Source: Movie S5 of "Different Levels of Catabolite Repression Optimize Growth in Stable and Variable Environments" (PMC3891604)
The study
The authors grow budding yeast (Saccharomyces cerevisiae) in glucose, switch them to another carbon source, and measure how long individual cells take to resume growth (the lag phase). They also cycled a laboratory strain repeatedly between glucose and maltose and isolated clones from the resulting populations.

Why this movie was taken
It shows one such clone, Isolate 3, derived from the S288c-type strain AN296 (the ancestor, shown in a companion movie). Cells were grown for 22 h in glucose, then transferred to maltose medium and held between an agar pad and a coverslip. Single panel, transmitted light (DIC/brightfield), grey; no fluorescence is shown. The end of a cell's lag was scored as the first appearance of a new bud or renewed growth of an existing bud. Methods give one image per 15 min for lag measurements, not confirmed for this file. Scale bar 5 µm and a clock in hours are printed on some frames; a frame without them also occurs, and the clock may not run in order at the ends of the file.

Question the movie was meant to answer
After transfer to maltose, which cells bud or grow, when does each start, and how alike are they?

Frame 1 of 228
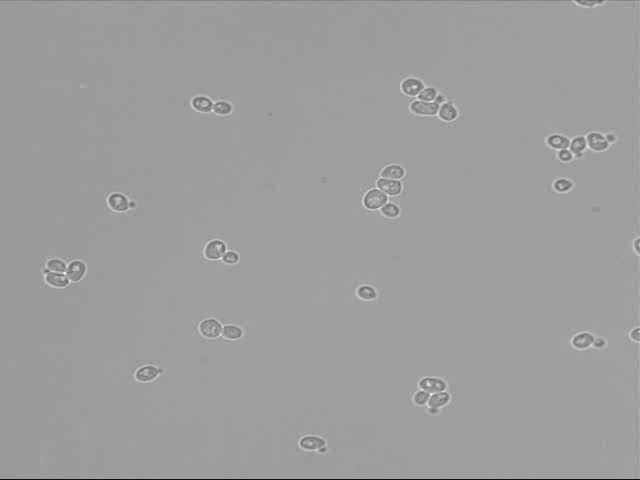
These are single cells and small mother-bud clusters of budding yeast, pressed into one layer so each can be followed as its sugar changes. A yeast cell grows by directing secretion and wall synthesis to one site, where a bud swells until it separates as a daughter. That takes steady carbon and ATP. From other work, glucose enters through hexose transporters and feeds glycolysis directly, while it also represses the MAL genes through Mig1. Maltose needs a proton-coupled permease to import it, maltase to split it into two glucoses, and a MAL activator to switch both on. Cells moved from glucose to maltose can therefore run short of energy before these proteins accumulate, and may also have to rebuild respiration. The movie asks how long that gap lasts in each cell of Isolate 3.

The cells look intact, with smooth outlines and paler internal areas that are probably vacuoles. Several carry tiny buds, others have larger buds or attached daughters, and a few appear unbudded, so the population came from glucose at mixed cell-cycle stages. These buds were probably begun on glucose, so they are not evidence of growth on maltose. One frame, here without a clock, cannot show whether any cell is growing or paused; enlarging or new buds will.

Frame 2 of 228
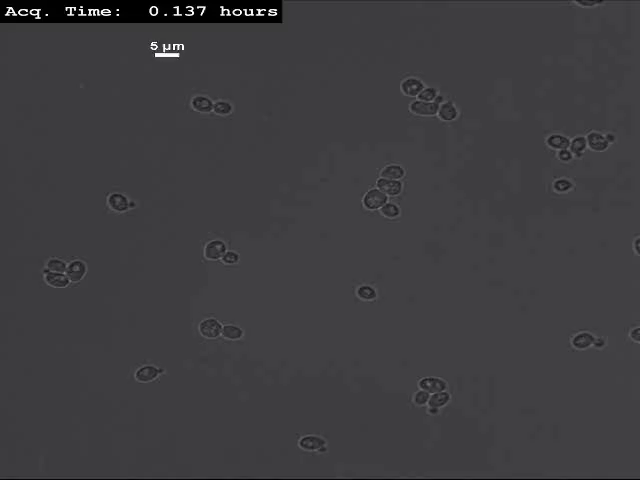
The cells show no visible growth: every mother, daughter and small bud keeps its size and place, and no new bud has appeared. The overall darkening affects the empty background as well, so it is a display change and not a response of the cells. The clock reads 0.137 h, about 8 minutes, but the previous frame carries no time, so the interval between them is unknown and may be very short. Even a bud on rich glucose would enlarge only slightly in a few minutes, so this stillness fits a pause but does not prove one.

The smallest buds, roughly 1.5 µm across beside mothers of about 5 µm, are now useful starting points. Those cells have already committed to division, so they can show recovery by enlarging an existing bud, whereas unbudded cells must first pass Start and choose a bud site. Underneath, cells are probably living on residual glycolytic intermediates and stored carbohydrate while any MAL induction begins, none of which is visible here.

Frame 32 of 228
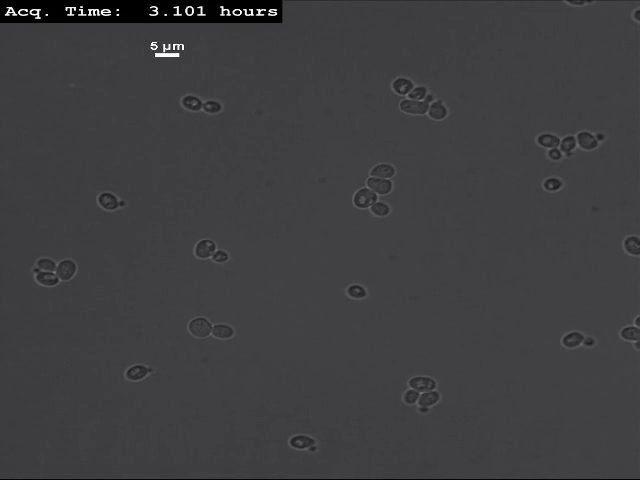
The cells are in a real lag for budding: about 3 h after the clock began, no bud has measurably enlarged and no new bud has appeared. On rich glucose, budding yeast typically divides about every 90 min, so these buds should have become full-sized daughters by now. That settles what the earlier, very short interval could not. Extra cells at the field's edge came in with a slow sideways drift of the whole view, not by division.

Not every cell is fully stopped, however. Both cells of one attached, unbudded pair have gained roughly 10% in outline area, and one cell each in the central cluster and left-hand trio about 6%, while most isolated cells have stayed within about 3%. In other work, many yeast cells grow slowly on maltose before their MAL genes are induced, even when those genes are deleted (PMC6211830), so this may be early growth; swelling by water or vacuole is an alternative.

The stall in budding spans unbudded, small-budded and large-budded cells, which suggests a shortage of energy or carbon rather than one cell-cycle checkpoint. In other work, glucose loss sharply inhibits translation (PMC6720308) and spreads actin patches into mother cells (PMC5349148). Paused cells and cells that will never recover still look the same.

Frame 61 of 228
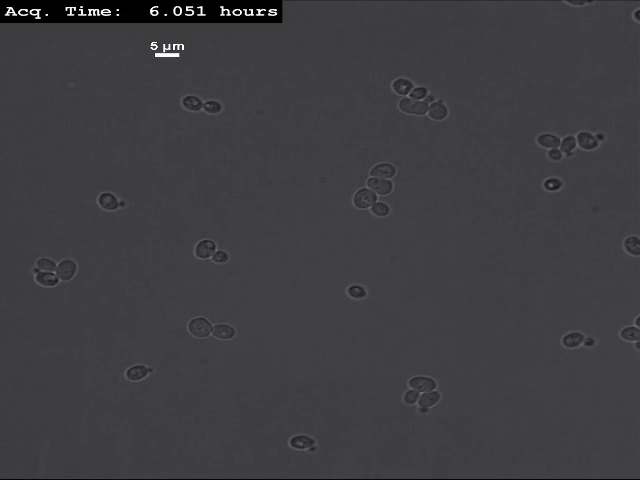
The cells remain in lag by the budding criterion: about 6 h on the clock, no new bud has appeared and no small bud has clearly resumed growth. The pause has outlasted several glucose-grown cell cycles in small-budded, large-budded and unbudded cells alike, so cell-cycle stage at transfer has not yet decided who restarts first.

Beneath that pause the cells are dividing into two kinds. Both cells of the unbudded pair have now gained nearly 20% in outline area since the start, as has the top cell of the central cluster; the right-hand cell of the left trio has gained about 11% and looks paler and smoother. Its dark partner and most isolated cells have stayed within about 3%. Some cells are therefore probably making mass or taking up water before they can bud.

Maltose use is probably held back by a positive-feedback problem: a cell needs some permease to import the sugar that activates its MAL regulator, and needs energy to make that permease. In other work, slow growth precedes MAL induction and recovery depends on restoring respiration (PMC6211830), which would fit this slow enlargement. Brightfield cannot separate these causes.

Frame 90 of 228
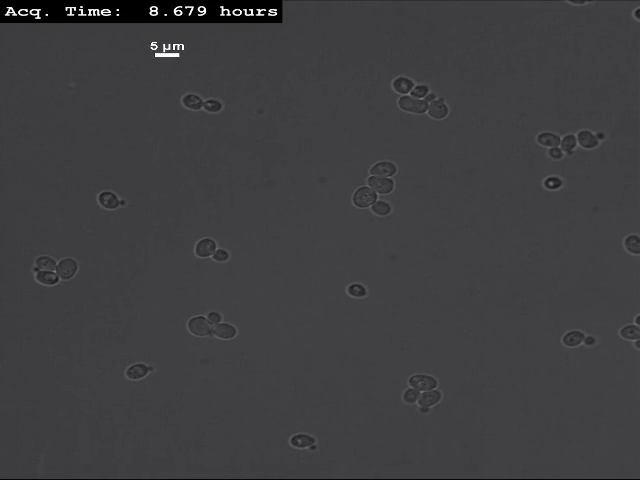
The first new bud has escaped the lag: an attached pair of full-sized cells has made it in the notch where they meet. Only a faint swelling is there at 7.7 h, a small bud is clear by 8.02 h, and it is nearly 3 µm across at 8.68 h. Its parent could be either cell. Budding beside a previous division site would fit the axial pattern of haploid yeast, though ploidy is not given here.

This cell has rebuilt enough energy supply to pass Start, polarise actin and deliver membrane and wall material to one site. The pair had been enlarging slowly for hours, so recovery began well before the bud; fast bud growth within about an hour is the later, switch-like step. A probable cause is permease and maltase crossing the level at which imported maltose sustains its own uptake. In other work, MAL induction coincides with this change from slow to fast growth (PMC6211830).

In the uppermost cluster, the inherited bud on the oblong cell has also lengthened, from about 1.5 to about 2 µm, so an already committed cell may be recovering too. Inherited buds elsewhere remain stalled. Cells sharing the same medium now differ in outcome, which points to internal differences.

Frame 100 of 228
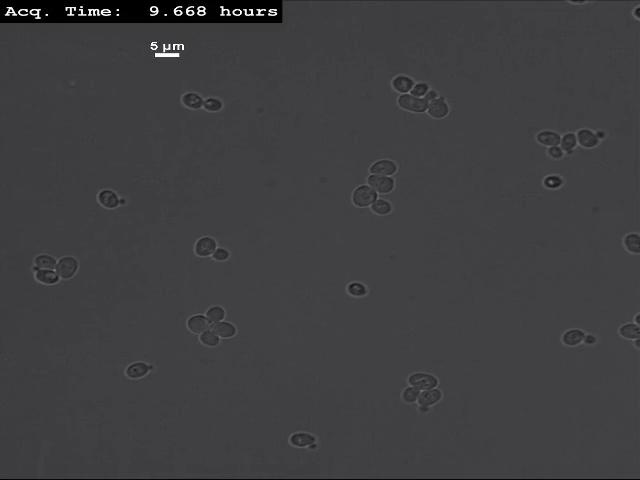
Both cells of the recovered pair now appear to be growing on maltose. A second bud emerges in the notch opposite the first; it is clear by 9.01 h and about 4 µm across by 9.67 h, while the first has grown from nearly 3 to about 4 µm. A budding yeast cell normally makes one bud at a time, so each partner has probably made one, though the necks are not resolved.

The two buds became clear within about 1 h of each other, after a lag of about 8 h. If the partners are mother and daughter, they may have inherited a similar metabolic state, such as respiratory capacity. Glucose leaking from the first cell to recover could also have helped its neighbour. Fast enlargement of both buds suggests that carbon and ATP supply now sustain steady secretion and wall synthesis.

The inherited bud on the oblong cell of the uppermost cluster has continued to enlarge, to about 2.4 µm from about 1.5 µm at the start. This is renewed growth of an existing bud, so a second group has left lag, although its bud grows far more slowly than those of the pair. The other visible buds remain stalled.

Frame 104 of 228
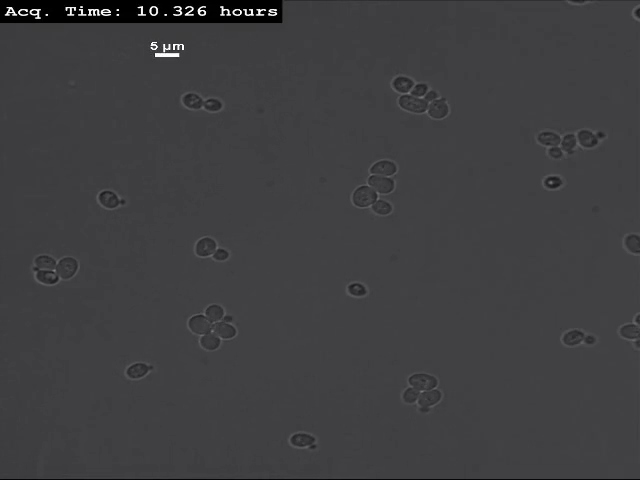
The recovered family has started another round of budding, so its growth on maltose is being sustained. A new bud about 1.5 to 2 µm across has emerged in the notch between one original cell and one of the roughly 4 µm buds. It was absent at 9.67 h and is clear at 10.33 h. The original cell is the likelier parent, because small daughters usually must grow before passing Start. If so, and if it also made the first bud, a little over 2 h separate its two buds, a plausible pace for growing yeast after about 8 h of lag.

The earlier buds have rounded out slightly, consistent with continuing wall synthesis. Maltose uptake and cleavage probably now supply enough carbon and ATP for repeated cycles, rather than one bud paid for by reserves.

The inherited bud in the uppermost cluster is still enlarging slowly, now about 2.5 µm. Its mother may have enough energy to extend a bud already under way while still short of the supply that drives the pair's fast growth. No other cell has clearly restarted, and any sugar leaking from the growing family has not visibly rescued more distant cells.

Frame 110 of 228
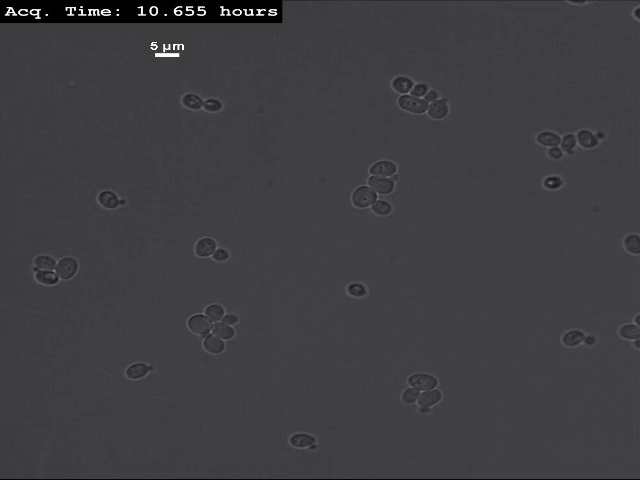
The recovered family keeps growing fast on maltose. In about 20 min its newest bud lengthens from under 2 to nearly 3 µm, so secretion and wall synthesis at that site are running briskly. On the opposite side, one of the earlier 4 µm daughters has enlarged slightly and been pushed outward, and a small dark body now sits in the notch between it and the larger original cell. This is probably another new bud, which would mean both original cells have begun a second round. The displacement also suggests that this daughter has separated, or is at least loosely held.

A further family may now be leaving lag. In the central cluster, a tiny protrusion has appeared beside the junction of its two upper cells. Those cells had been enlarging slowly for hours without a bud, as the first pair did. If the protrusion enlarges, budding here came about 2.6 h after the first new bud, consistent with cells crossing a MAL or respiration threshold independently. The inherited bud of the uppermost cluster has reached about 2.7 µm; inherited buds elsewhere remain stalled.

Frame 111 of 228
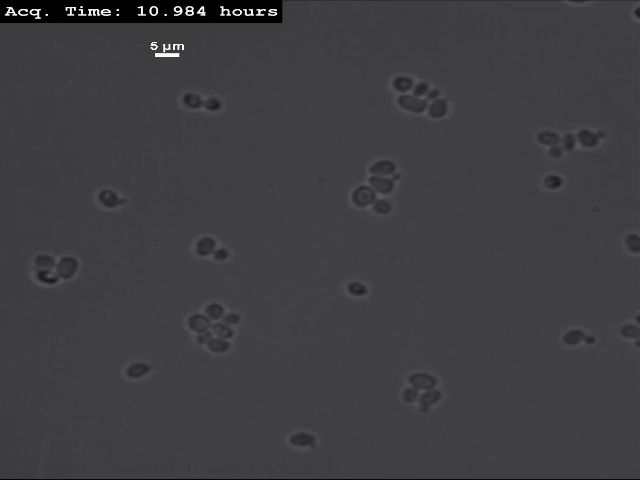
The central cluster has now left lag: the tiny protrusion beside the junction of its two upper cells has grown in about 20 min into a distinct bud roughly 1.5 µm across, supporting the tentative call at 10.66 h. Its parent could be either cell. It became visible about 2.6 h after the pair's first bud, so even cells of one isolate in the same medium restart at quite different times. Cell-to-cell differences in respiratory recovery or MAL induction probably set that delay.

In the first family, the dark body in the notch is also confirmed as new growth, now about 2 to 3 µm long and pushing the neighbouring daughter further outward. Both original cells have therefore probably entered a second budding round.

Focus has shifted, darkening and blurring the cells, so small size changes elsewhere cannot be trusted; no other new restart is clear.

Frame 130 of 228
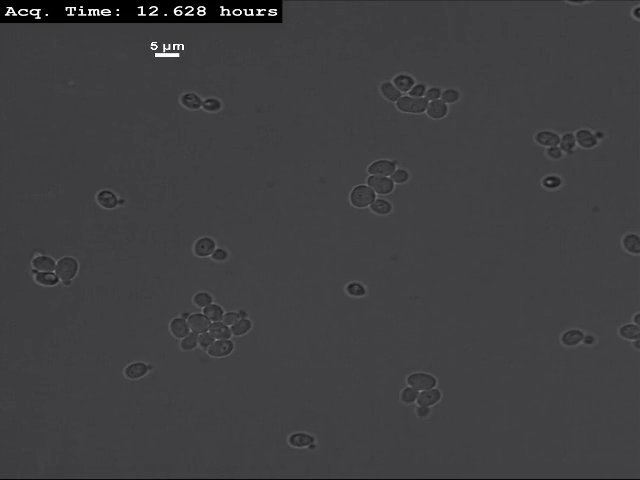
More cells are now leaving lag, while the first family multiplies on maltose. That family goes from about six or seven visible bodies to about twelve, counting buds, in roughly 1.6 h. This near-doubling suggests that maltose import and cleavage now sustain repeated cycles, probably because growing cells pass permease and maltase to their daughters.

The uppermost cluster has moved from slow to fast growth. The tiny protrusion its round cell had carried since the start begins to extend near 11.3 h and is over 3 µm across by 12.63 h, and a new bud, first visible at 11.64 h on the other side, is already over 4 µm long. Buds begun on glucose can thus resume. The inherited bud beneath the lower cluster does the same: about 1.6 µm wide for nearly 12 h, it has clearly enlarged by 12.63 h. The central cluster's bud exceeds 3 µm.

In the left-hand trio two cells bud together at 12.63 h, one with a tiny dark bud on the rightmost cell, the other with a pale bump on the outer side of the upper-left cell. Their dark partner does not change. Most isolated small-budded cells remain stalled. Restarts so far are concentrated in clusters, perhaps through shared ancestry or leaked glucose.

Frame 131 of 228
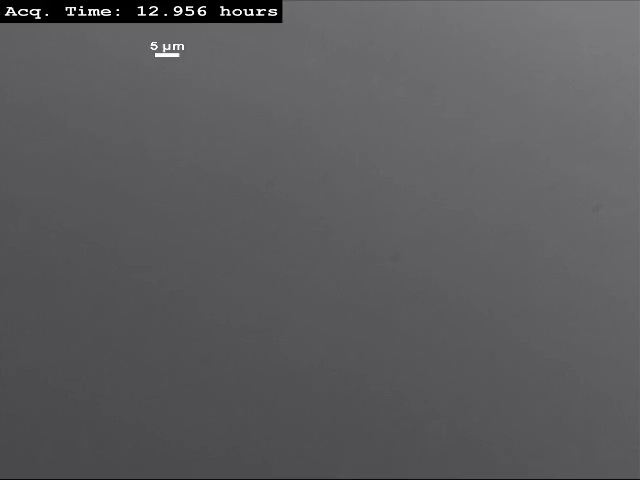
The yeast cannot be assessed at 12.96 h, because growing families and stalled cells alike have vanished into an almost featureless field, most simply through a loss of focus. Death or detachment is a poor explanation. Lysed yeast usually leave their walls behind as visible ghosts, and cells at such different stages of recovery, held under a coverslip, would be unlikely to disappear together within about 20 minutes.

No bud can be scored as appearing, enlarging or remaining stalled here. The growing families probably continued importing and splitting maltose, since nothing suggests their medium changed, but this frame does not show it. Any cell that left lag during the gap will be recognised only when cells are visible again, so its restart time will be uncertain by at least the length of the gap. The tiny bud on the left-hand trio, first seen at 12.63 h, still needs later enlargement to confirm sustained recovery.

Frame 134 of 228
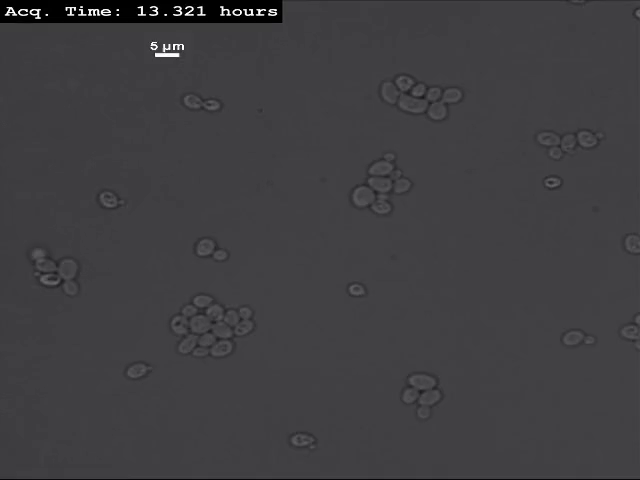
The yeast came through the blank interval alive and still growing on maltose, which confirms that focus was lost rather than cells. Two cells of the left-hand trio have now truly restarted. A bud about 3 µm long sits beneath the rightmost cell, and the pale bump on the upper-left cell has become a round body of 2 to 3 µm, apparently growing slightly above the plane of the others. Both were barely visible at 12.63 h. Such fast enlargement in two attached cells at the same time points to a sustained carbon and ATP supply, and to partners sharing a similar state; the third, dark cell keeps only its tiny old bud.

The first family has about thirteen visible bodies, against about twelve before the gap, so its expansion continues. In the central cluster, a bud of about 2 µm stands on the uppermost large cell, and another small body lies between that cell and the roughly 3.5 µm daughter. The lower cluster's resumed bud is now close to 3 µm.

Isolated cells with inherited tiny buds still look stalled at over 13 h, while neighbouring clusters proliferate. Recovery remains sharply uneven, consistent with each cell or lineage separately crossing a MAL or respiration threshold; sugar leaking from growing families has not visibly rescued these cells.

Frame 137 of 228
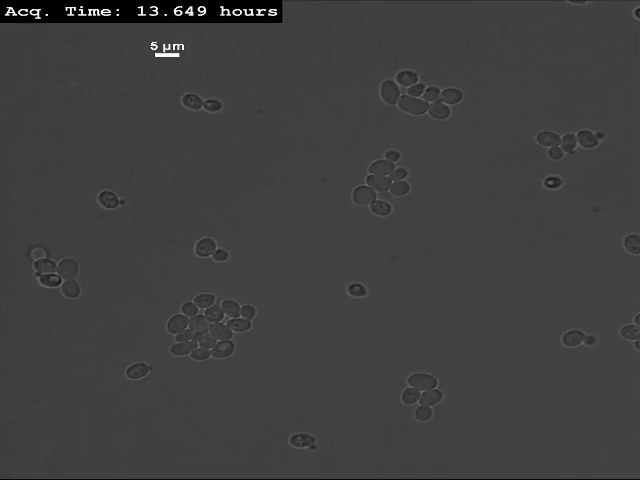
The cells that have left lag keep building buds, and the central cluster now clearly has two growing at once. The small body beside its roughly 3.5 µm daughter has reached about 2.5 µm, supporting the earlier call of a further round, while a bud on its uppermost cell has enlarged from about 2 to 3 µm. The left-hand trio's new bud is rounder and nearly 4 µm across, and the lower cluster's bud is also larger. The first family's cells push one another outward, with perhaps a fourteenth body appearing. Focus has changed and exaggerates edges, but the tiny buds on isolated cells, imaged identically, have not enlarged comparably.

Those isolated cells look darker and more granular, whereas many growing cells look paler and smoother. Starved yeast can compact their cytoplasm in other work, so the stalled cells may be denser, although their height in the focal plane could contribute. Their low energy state probably persists while neighbours use maltose.

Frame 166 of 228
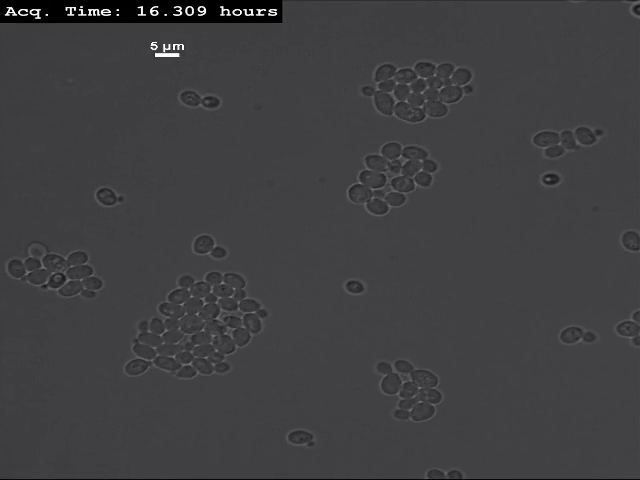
The recovered lineages are now in sustained exponential growth on maltose. The first family grows from about 15 visible bodies to more than 40, buds included, in 2.7 h: a doubling time of a little over 2 h. The uppermost, central and lower families roughly double. Dividing cells probably hand on permease, maltase and respiratory capacity, so their descendants need no new lag.

In the left-hand trio both recovered cells have gone into a second round: the rightmost makes another bud by 14.30 h, and one appears beside the upper-left cell at 14.64 h, next to its first daughter. That daughter, a pale ring lifted out of focus, has grown from about 3 to 4 µm, so it is alive. The dark cell beside them shows no clear growth.

Two late starters begin to move. In the right-hand cluster the body beneath the leftmost cell lengthens from about 3 to 4 µm by 16.3 h, while the cluster's tiny terminal bud stays still. The bud of the isolated pair near the right edge also starts to enlarge after about 15 h, far from any large family. Cells pushed in from beyond the lower edge belong to a family whose start is out of view.

Other isolated cells remain stalled beyond 16 h, including one that the first family has just touched.

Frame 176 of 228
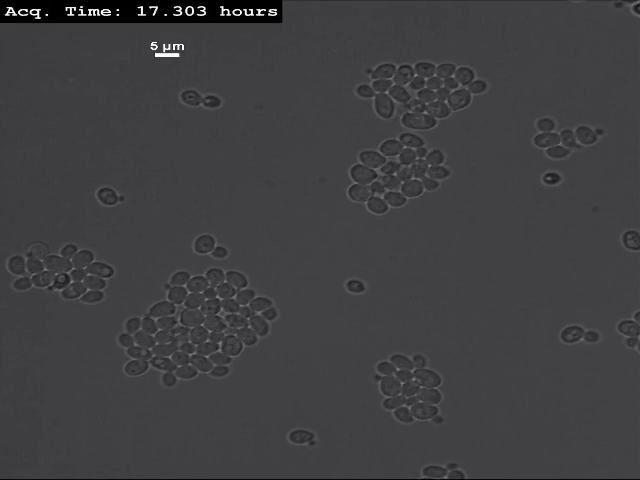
The right-hand cluster is now clearly budding again, about 8 to 9 h after the first escape. Its leftmost cell shows no upper bud at 16.31 h, has a small one by 16.64 h, and carries one about 3.5 µm across by 17.30 h; the daughter beneath it has lengthened further, to nearly 5 µm. The tiny terminal bud at the cluster's other end remains stuck, so even attached cells differ in recovery, probably in respiration or MAL induction.

The isolated pair near the right edge has left lag as well: its bud grows from about 2.5 to more than 3 µm. It does so without touching any growing family, so neither clustering nor contact is required.

Established families keep dividing on maltose. The lower family gains peripheral buds, going from about 10 to 14 visible bodies, the first family spreads outward, and the uppermost and central families come into contact. A small body appears between the two cells that have been pushed in over the lower field edge, probably a new bud of a family mostly out of view.

The remaining isolated cells stay paused. The pale daughter in the left-hand family loses contrast; having grown earlier above the plane, it is more likely still out of focus than lysed.

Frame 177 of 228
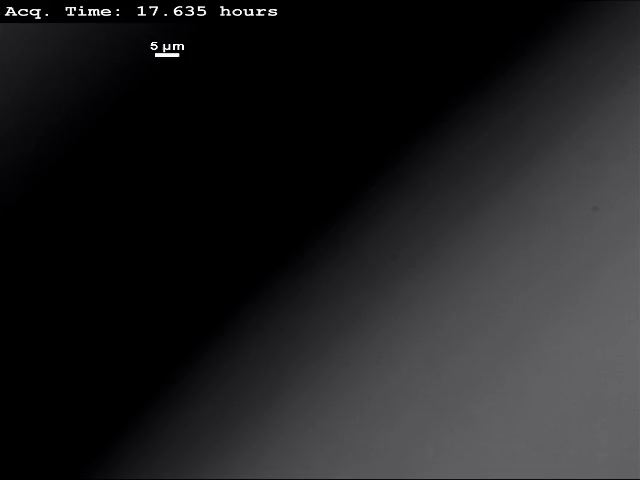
The yeast cannot be assessed at 17.64 h: growing families and stalled cells have all disappeared together behind a broad shadow and an even blur, which points to lost focus and illumination, not to a response of the cells. Lysis or detachment within 20 minutes would be unlikely to remove every cell at once and leave no wall ghosts, and the cells came through the earlier blank interval intact.

No restart, bud enlargement or continued pause can be scored here. The established families are probably still importing and splitting maltose. At their doubling time of a little over 2 h, they should add only about a tenth to their number in this interval, so a brief gap would barely affect their growth estimate. It matters more for late restarts, whose timing becomes uncertain. The stuck terminal bud of the right-hand cluster, the growing bud of the right-edge pair and the isolated cell now touching the first family all still have to be followed.

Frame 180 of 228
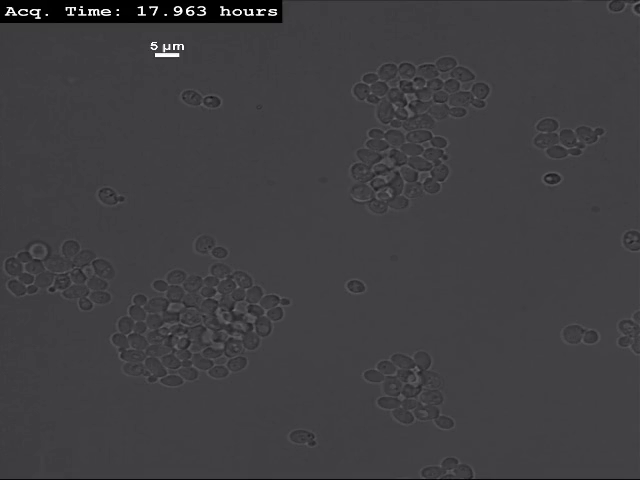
The recovered families have come through the second blank interval still growing on maltose, so focus was lost, not cells. The first family now has very roughly 70 visible bodies, against more than 40 at about 16 h, consistent with the earlier doubling time of a little over 2 h. Its central cells overlap and crowd, so the count is approximate, but maltose supply is not obviously limiting growth.

The right-hand cluster's restart is sustained and spreading through it. Its upper bud has enlarged from about 3.5 to 4.5 µm since 17.30 h, the daughter beneath now carries a bud of its own, and the tiny inherited bud on the middle cell has begun to enlarge, while the terminal bud is still under 2 µm. At the lower edge the suspected bud is now a distinct body of about 3.5 µm, so the family entering there is dividing.

Several isolated cells still carry tiny buds with no clear enlargement after almost 18 h, probably below the MAL or respiratory threshold. The left-hand family's pale daughter is now a crisp ring, in a frame where the focal plane has shifted, which fits a whole cell lifted above its neighbours rather than an empty wall.

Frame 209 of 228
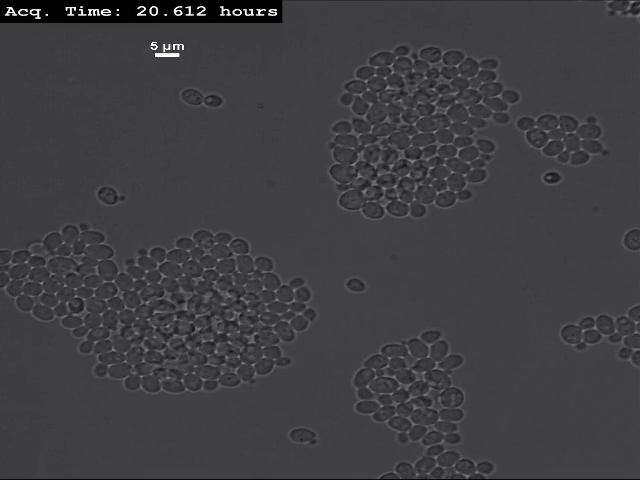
The families growing on maltose keep expanding, and late cells are still joining them. The smaller families roughly double every 2 to 2.5 h, and the lower one rises from about 20 to 40 visible bodies. The footprints of the two large colonies now need about 3 h to double, but their centres are piling up, so this need not mean slower division. The left-hand and first families meet near 18.6 h, and crowding there makes cell counts unreliable.

The pair near the right edge, whose bud had already resumed, makes a new bud by 18.29 h and reaches the family at the field edge by about 20 h. A single cell that the first family touched about 16 h also recovers: its tiny bud, unchanged since glucose, starts to enlarge near 18 h and is about 3 µm across by 20 h. Leaked glucose could have helped it, though chance would do as well. The pair just above the first family is different. A bud beside it at 18.96 h comes from the family cell underneath, so touching growing cells has not clearly restarted that pair. The dark cell in the left-hand family stays small despite growing neighbours.

Several isolated cells, some with tiny inherited buds, remain stalled beyond 20 h, either still below threshold or no longer able to recover.

